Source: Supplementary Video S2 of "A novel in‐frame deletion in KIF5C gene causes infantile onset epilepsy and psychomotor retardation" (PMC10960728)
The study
The authors examine a newly found KIF5C variant, p.Ser90del, in the ATP-binding domain of this kinesin motor, using biochemistry, cultured cells and Drosophila.

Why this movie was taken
It is an artificial cargo-trafficking assay in live COS7 cells. KIF5C carries eGFP and FRB (green); peroxisomes carry PEX3-RFP-FKBP (red). Rapamycin makes FRB and FKBP dimerise, which is meant to link the motor to the peroxisome surface; green and red overlap appears yellow. Three panels, left to right: wild-type KIF5C, p.Ser90del, and p.Glu237Val, a previously reported variant in the microtubule-binding domain used for comparison. A "+Rapamycin" label is present in the last frame but not the first; the exact time of addition is not stated. Confocal, 63X objective; the methods give one image every 15 s, but the file may show fewer. Each panel has its own clock, running from about 0 to about 25 min (read as min:s). No scale bar is visible in the frames supplied.

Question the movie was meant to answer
How are KIF5C and peroxisomes distributed in each panel, and does either change over time with rapamycin?

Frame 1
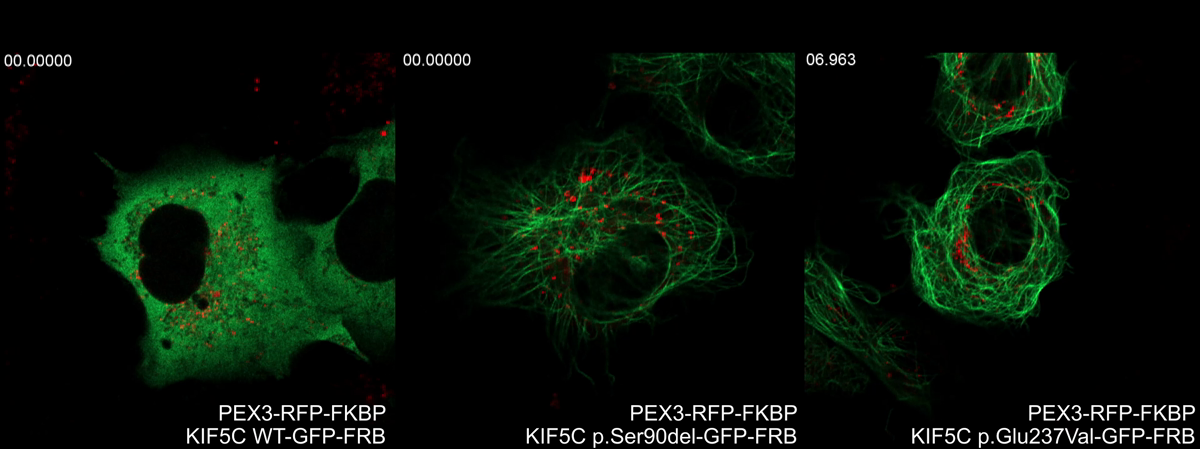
KIF5C is a kinesin-1 motor that normally uses cycles of ATP binding and hydrolysis to step toward microtubule plus ends, which in COS7 cells mostly point toward the periphery. Peroxisomes usually move little over long distances in these cells, so they make good passive cargo: once rapamycin joins FRB on the motor to FKBP on PEX3, a working motor should carry them outward. The assay asks whether each variant can still be recruited and still haul a load.

No rapamycin label is present yet, and the motors already differ. Wild-type KIF5C fills the cytoplasm and is excluded from the nucleus, as expected if most of it is autoinhibited or binds tracks only briefly. Its peroxisomes are small puncta, concentrated around the nucleus; their orange tint probably reflects surrounding cytosolic motor rather than recruitment. p.Ser90del and p.Glu237Val instead decorate curving filament networks, almost certainly microtubules, although no tubulin marker is shown. This suggests that both variants bind tracks tightly and release poorly, resembling a rigor state, but a still image cannot show whether they step. Their peroxisomes also lie largely around the nucleus, with some clumping, and remain distinct from the motor signal. The p.Glu237Val clock already reads 06.963, so the panels may not share a starting time.

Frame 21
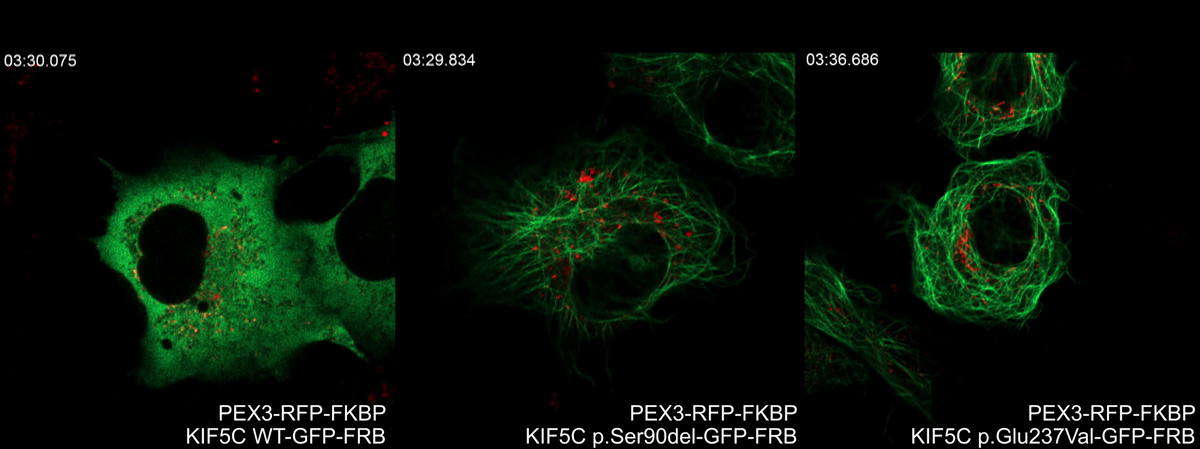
Wild-type KIF5C is loading onto peroxisomes. Through 2:37 the puncta carry little more eGFP than the cytosol around them, but by 3:30 many beside and below the nucleus carry clearly more. The change falls within the last minute, which fits FRB on the motor being captured by FKBP on PEX3, probably because rapamycin has just reached the cell, although no label marks its addition yet. The peroxisomes have not spread outward: they remain perinuclear with only local jiggling, so recruitment is visible before any net transport. Each organelle may still need enough active motors to overcome whatever holds it in place.

p.Ser90del and p.Glu237Val stay on largely the same filament networks, and their peroxisomes shift only locally. The p.Glu237Val peroxisomes, which had less eGFP than their surroundings until now, gain a little in this same last image, an early hint that this variant can also be captured; the p.Ser90del peroxisomes show no gain yet. The persistent decoration supports strong track binding, but does not show how long individual motors stay bound.

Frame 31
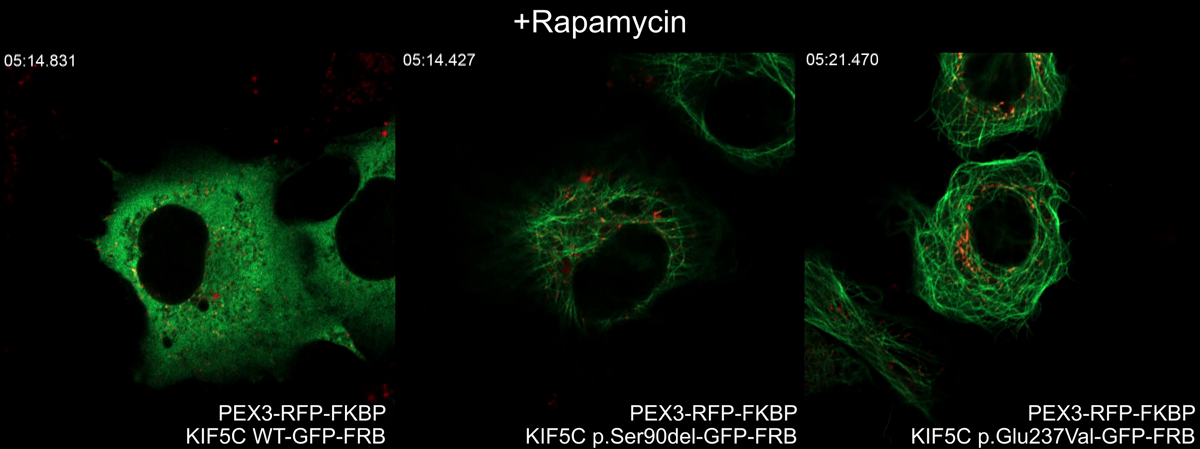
Wild-type KIF5C is beginning to pull peroxisomes away from the nucleus. By 4:22 the cluster below the nucleus is already spreading apart, and by 5:14 perinuclear RFP has fallen by about a quarter since 3:30 while small motor-positive puncta appear near the cell's left margin. That fits plus-end-directed hauling, although single organelles cannot be followed and some may have left the focal plane. The rapamycin label appears at 4:22, one image after the puncta gained eGFP, so it may lag the drug's arrival.

Both variants now couple to cargo too: eGFP rises on their peroxisomes above the nearby filaments, from 4:22 in p.Ser90del and further in p.Glu237Val. The organelles have barely moved, so their earlier overlap with filaments cannot explain the gain. They stay perinuclear, and p.Glu237Val peroxisomes jiggle only about half as much from 4:22 onward, as expected if track-bound motors tether them. The p.Ser90del cell's outer filaments fade and its nuclear outline widens, as its large peroxisome clump blurs; this is more likely focal drift than microtubule loss or motor release.

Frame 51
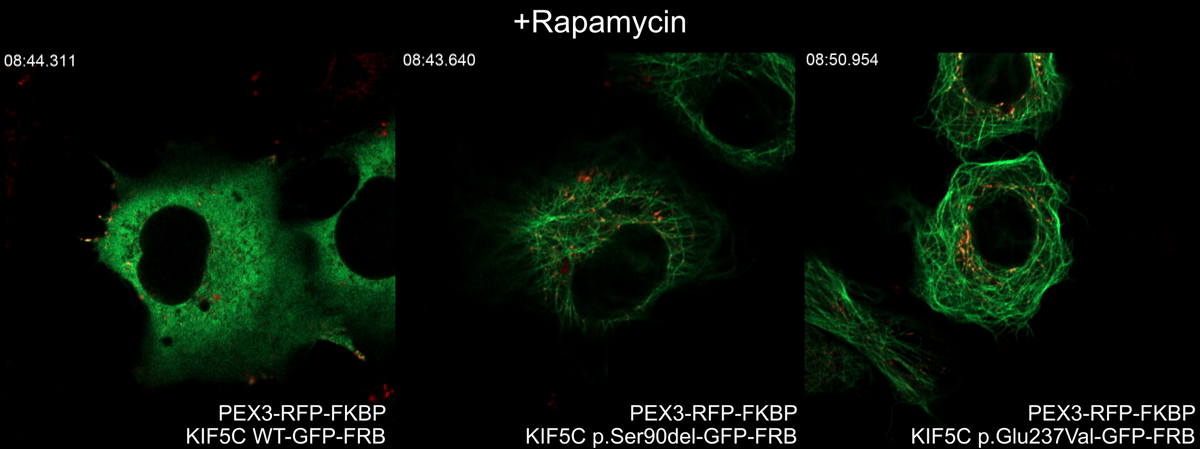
Wild-type KIF5C is now delivering peroxisomes to the cell's edge, which strengthens the hauling reading at 5:14. Perinuclear RFP falls steadily to about a third of its starting level, while organelles carrying both RFP and eGFP gather in the left-hand protrusions, the tip of the lower-right process and other corners. Loss from the centre accompanied by gain at the tips argues against focal drift alone and fits motors running to microtubule plus ends and stalling where tracks end. Plenty of motor stays cytosolic, probably because it outnumbers FKBP sites. One RFP-dominated clump beside the nucleus does not move; eGFP there is below that of the surrounding cytosol, so it has apparently recruited little motor.

Both variants keep their peroxisomes perinuclear while these gain still more eGFP, so coupling yields no net transport. The p.Ser90del peroxisomes now jiggle roughly half as much as before the drug label, although the filaments around them shift nearly as much as ever. That is what tethering predicts: captured motors hold each organelle to its tracks. The p.Ser90del cell's outer filaments return by 6:59, supporting focal drift rather than motor release as the cause of their earlier fading.

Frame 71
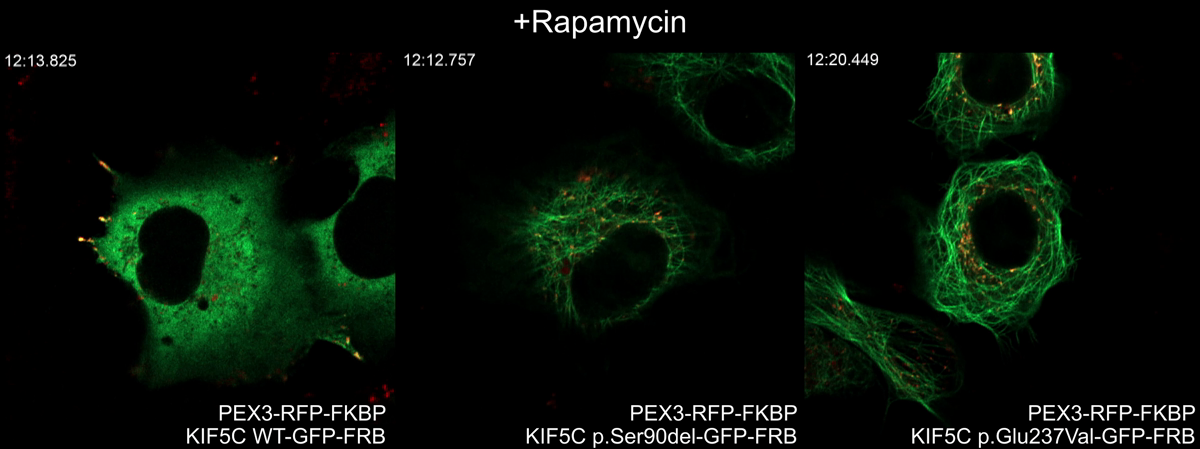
Wild-type KIF5C has moved from delivering peroxisomes to packing them at the cell's extremities. Between about 9:36 and 12:13 RFP at the tips rises by about half, with eGFP, in the left-hand protrusions and the lower-right process, while perinuclear RFP falls to about a quarter of its starting level. Continued arrival, tighter packing, or both could explain this. The retained tip signal suggests that outward pull outweighs any dynein-driven return. The motor-poor clump beside the nucleus is dimmer than at the start but still in place, as expected for cargo that never loaded enough motor.

p.Glu237Val peroxisomes look more evenly mixed in RFP and eGFP, yet they remain packed around the nucleus. p.Ser90del peroxisomes keep gaining eGFP and also stay central, hardly shifting from one image to the next. The decorated filaments bend and shift slightly but persist, so more time and more recruited motor have not rescued transport: the block probably lies in motor stepping rather than slow recruitment.

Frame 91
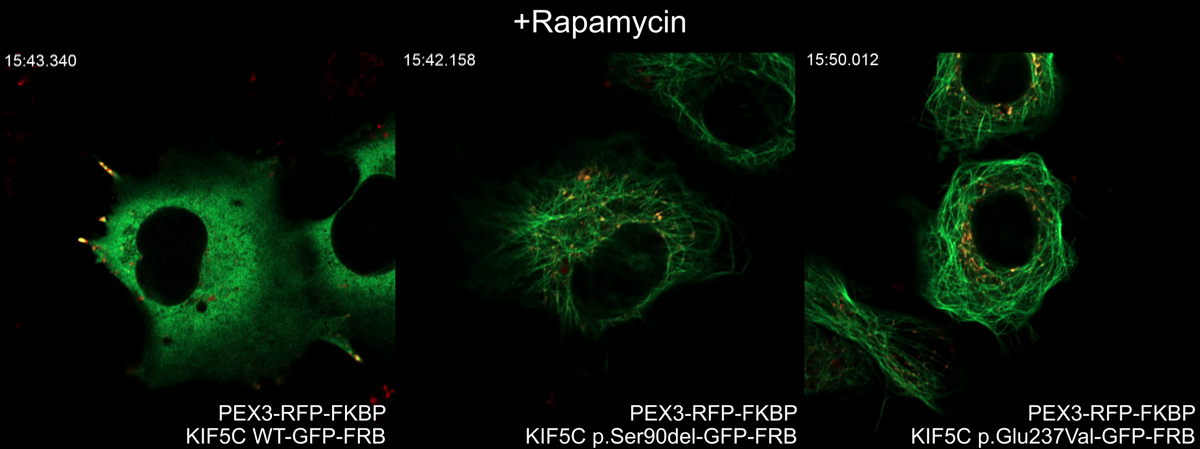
Wild-type KIF5C has largely reached a steady distribution: peroxisomes carrying both RFP and eGFP remain packed in the left-hand protrusions and lower-right process, with no clear return inward. Continued plus-end pulling, trapping at track ends, or both could hold them there. Delivery appears nearly finished, although a few RFP-dominated puncta remain near the nucleus, perhaps with too little motor. The upper-right corner loses its punctum by 15:43 as the nearby cytosol dims, so a focal shift is more likely than retrograde transport.

p.Ser90del filaments extend farther outward after 14:50, but this broad, abrupt change again suggests refocusing rather than microtubule growth or motor movement. The eGFP excess on its peroxisomes survives the refocusing almost unchanged, so their motor signal does not depend on the plane and supports real coupling. No peripheral accumulation appears despite those outer tracks coming into view. p.Glu237Val is essentially unchanged, its peroxisomes still ringing the nucleus, so neither variant shows delayed rescue.

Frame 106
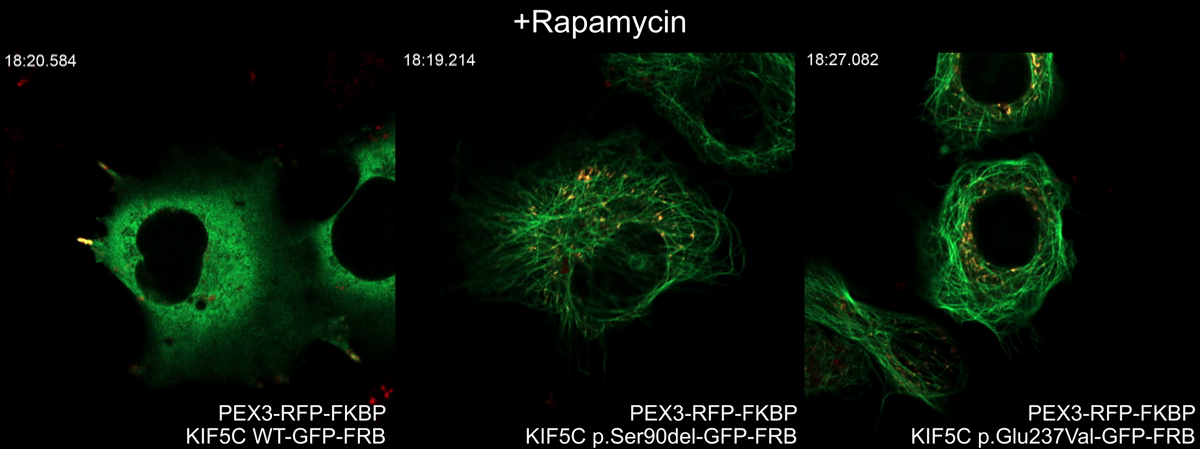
Wild-type KIF5C still holds peroxisomes at the cell's extremities, and transport looks essentially complete. The left-most tip stays bright in both RFP and eGFP, while the upper-left and lower-right tips dim; the lower-right cytosol also fades, so those tips leaving the focal plane are more likely than dynein-driven return or motor release. A third, short protrusion between the two left ones behaves differently: its tight cluster of peroxisomes vanishes between 15:43 and 16:35, and the protrusion itself almost disappears. It may have retracted or lifted. A fainter mixed cluster shows at the base of the neighbouring left-most protrusion at 16:35, so some of its cargo could have been passed there, but the step was not seen.

p.Ser90del peroxisomes barely move over these two and a half minutes. In this sharper plane, many carry mixed signal and sit where decorated filaments cross or converge, most clearly beside the nucleus on its outer side. This strengthens the case for tethering: several stalled motors on one organelle could grip more than one microtubule and pin it. p.Glu237Val peroxisomes also stay around the nucleus on persistent filament arrays, so neither variant shows late outward transport.

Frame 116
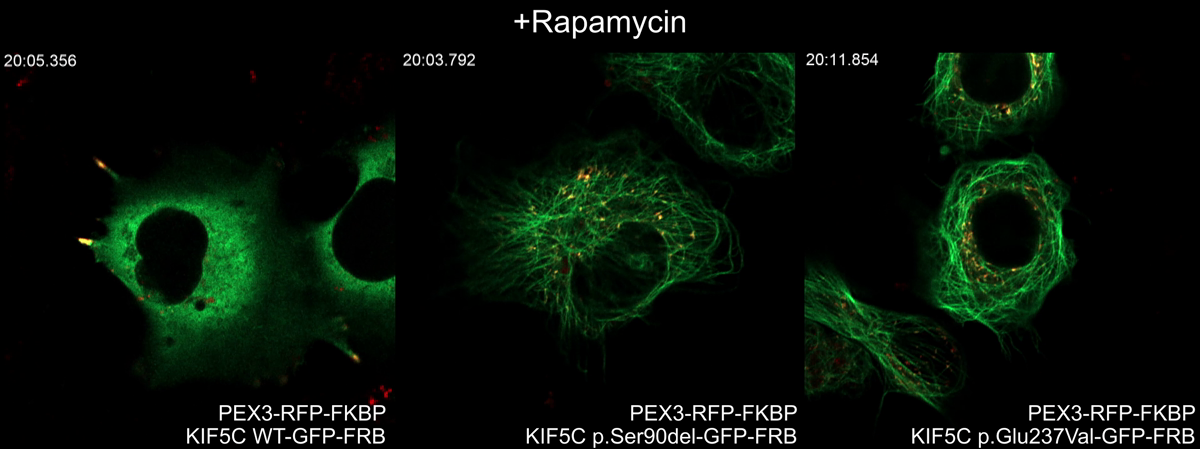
Wild-type KIF5C keeps peroxisomes at the cell's extremities, with only small rearrangements in an otherwise settled distribution. The upper-left protrusion, which had dimmed by 18:20, regains strong RFP and eGFP: beaded along its outer stretch at 19:12, then concentrated near the tip by 20:05. This recovery supports my earlier reading that the dimming was mostly a focal shift rather than motor release or dynein-driven return, although peroxisomes may also be shuffling within the protrusion as motors push them against the track ends. The RFP-dominated puncta by the nucleus stay put, and a few faint mixed ones appear along its lower edge by 20:05. They are too few to indicate a return and could have entered the focal plane.

p.Ser90del and p.Glu237Val are essentially unchanged: individual peroxisomes and clumps hold their positions among decorated filaments, as expected if motors that stay attached without stepping pin their cargo.

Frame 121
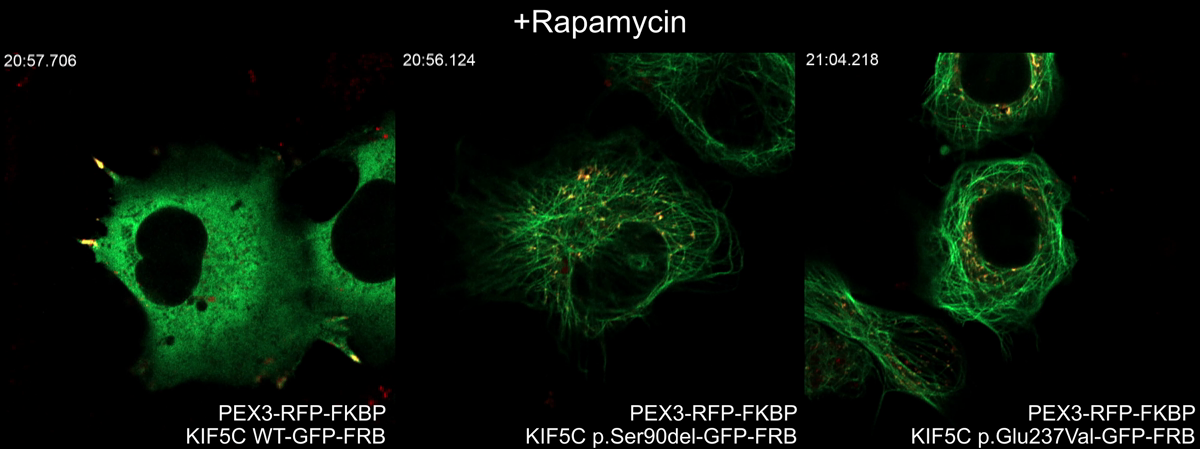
Wild-type KIF5C is still holding peroxisomes all around the cell's edge, and more of that peripheral pool is now visible. The thin outer cytoplasm brightens across this cell and its neighbour at once, so the focal plane has probably moved closer to the substrate; new motor synthesis or release would not act so fast in both cells. In this plane the left-hand tips remain rich in RFP and eGFP, the lower-right process shows additional motor-positive strands with peroxisomes, and puncta reappear at the upper-right corner and along the lower margin. Their return supports focal shift, rather than retrograde transport, as the reason the upper-right punctum vanished by 15:43. The faint mixed puncta under the nucleus have mostly gone, as expected if they too depended on focus, while the RFP-dominated clump stays put.

p.Ser90del and p.Glu237Val peroxisomes keep their central positions on the decorated filaments, with no sign of outward transport.

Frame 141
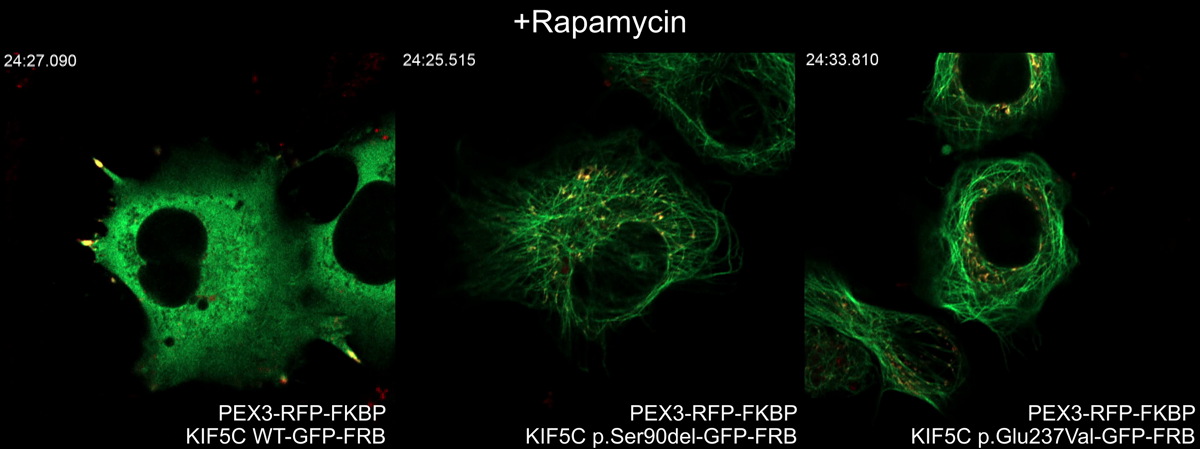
Wild-type KIF5C keeps its peroxisomes parked at the cell's extremities: the left-hand and lower-right tips stay rich in RFP and eGFP, one mixed punctum becomes clearer along the left margin, and a bright one stands out on the lower margin at 24:27. The thin outer cytosol dims until 23:34 and then brightens again by 24:27, while the tips persist throughout; wavering focus fits this better than loss and regain of motor. A few RFP-dominated puncta appear below the nucleus at 22:42 and are gone by 24:27; they may have crossed the focal plane or moved briefly, but they do not amount to a return. The RFP-dominated clump beside the nucleus never leaves.

p.Ser90del and p.Glu237Val peroxisomes still hold their central positions on decorated filaments, now rich in motor. About 20 minutes after the rapamycin label, neither shows outward transport. The simplest explanation is motors that are recruited and grip microtubules but cannot step productively, although only a few cells are shown.

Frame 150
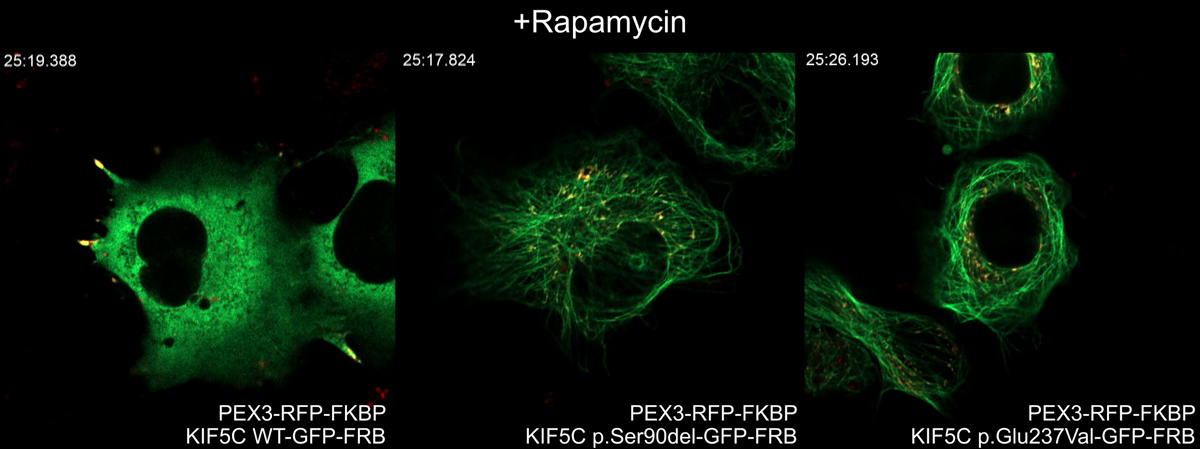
Wild-type KIF5C still holds its peroxisomes at the cell's extremities as the movie ends. The left-hand and lower-right tips keep strong RFP and eGFP. The bright mixed punctum on the lower margin is replaced by a fainter patch slightly inward. The cytosol along that margin dims slightly too, so a lifting focal plane or slight edge retraction is more likely than dynein-driven return. The RFP-dominated clump beside the nucleus stays put.

Scattered RFP puncta outside the motor-filled cells have only shuffled within the same patches and never collected at an edge. They probably belong to neighbours with little or no KIF5C, which would suggest that motor, not rapamycin alone, is needed to drive clustering at tips, though the outlines of those cells are invisible.

p.Ser90del and p.Glu237Val are unchanged: filaments stay decorated and peroxisomes keep their central positions. The final contrast is outward delivery by wild-type motor against retention with both variants, which load motor onto peroxisomes but pin them, consistent with tight track binding without productive stepping.

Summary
KIF5C normally couples ATP hydrolysis to stepping toward microtubule plus ends, and rapamycin is meant to join it to peroxisomes. At the start, wild-type motor is mostly cytosolic, while p.Ser90del and p.Glu237Val already decorate filaments that are almost certainly microtubules. Peroxisomes are largely central in all three panels.

The rapamycin label is absent at 3:30 and present by 4:22. Peroxisomes gain eGFP by 3:30 with wild-type motor and slightly with p.Glu237Val, and by 4:22 with p.Ser90del, so the label may lag the drug. Wild-type peroxisomes begin to spread by 4:22. Perinuclear RFP falls to about a third by 8:44 and a quarter by 12:13 as tips fill, and the pattern then holds to 25:19. Most later losses and returns at tips coincide with changes in the surrounding cytosol, so they are probably focal shifts; one short protrusion that empties by 16:35 is a possible exception.

Both variants' peroxisomes load motor but remain central, and their local jiggling falls to about half or less while the filaments keep shifting much as before. This fits motors that tether cargo to tracks without stepping productively.

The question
Wild-type KIF5C is diffuse throughout, with a motor-rich fraction appearing at the tips as peroxisomes move there after rapamycin (0:00, 8:44, 15:43, 25:19). p.Ser90del and p.Glu237Val remain on filaments before and after rapamycin, and their peroxisomes acquire motor signal but stay central without outward redistribution (same frames).

The movie answers clearly how motor and cargo are distributed in these cells. Recruitment by both variants is well supported: eGFP on their peroxisomes starts below its surroundings and rises well above, while the organelles hardly move, so static overlap with filaments cannot explain it. Whether rapamycin causes the changes is answered only partly: the addition time is uncertain, no untreated control is shown and few cells are visible. Rigor-like binding is an inference.

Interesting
Wild-type peroxisomes gather in a few protrusions rather than evenly along the edge (15:43, 25:19). KIF5C may favour particular tracks; in COS cells single kinesin-1 motors move mainly on stable, acetylated or detyrosinated microtubules [PMC2749942]. The pattern is clear here, the cause a guess, and tracks simply converging in protrusions could also explain it. Staining for modified and total tubulin, with z-stacks, would test it.

Variant peroxisomes become quieter as they load motor: p.Glu237Val jiggling halves by 4:22, and p.Ser90del jiggling drops more gradually, to about a third by 10 min. Stalled motors may pin organelles that were previously free to drift. Confidence is moderate, with few cells. Faster imaging with and without rapamycin, or removing microtubules, would test it.

Loading itself differs in speed. eGFP on p.Ser90del peroxisomes keeps rising to the end, roughly doubling its excess between 8:44 and 20:57, whereas p.Glu237Val gains most of its signal by about 7 min and wild type by about 6 min. Motor may be released only slowly from tracks in p.Ser90del. The trend is clear here, the reason a guess; RFP bleaching cannot raise eGFP, but expression level could matter. Photobleaching recovery of each motor on filaments, at matched expression, would test it.

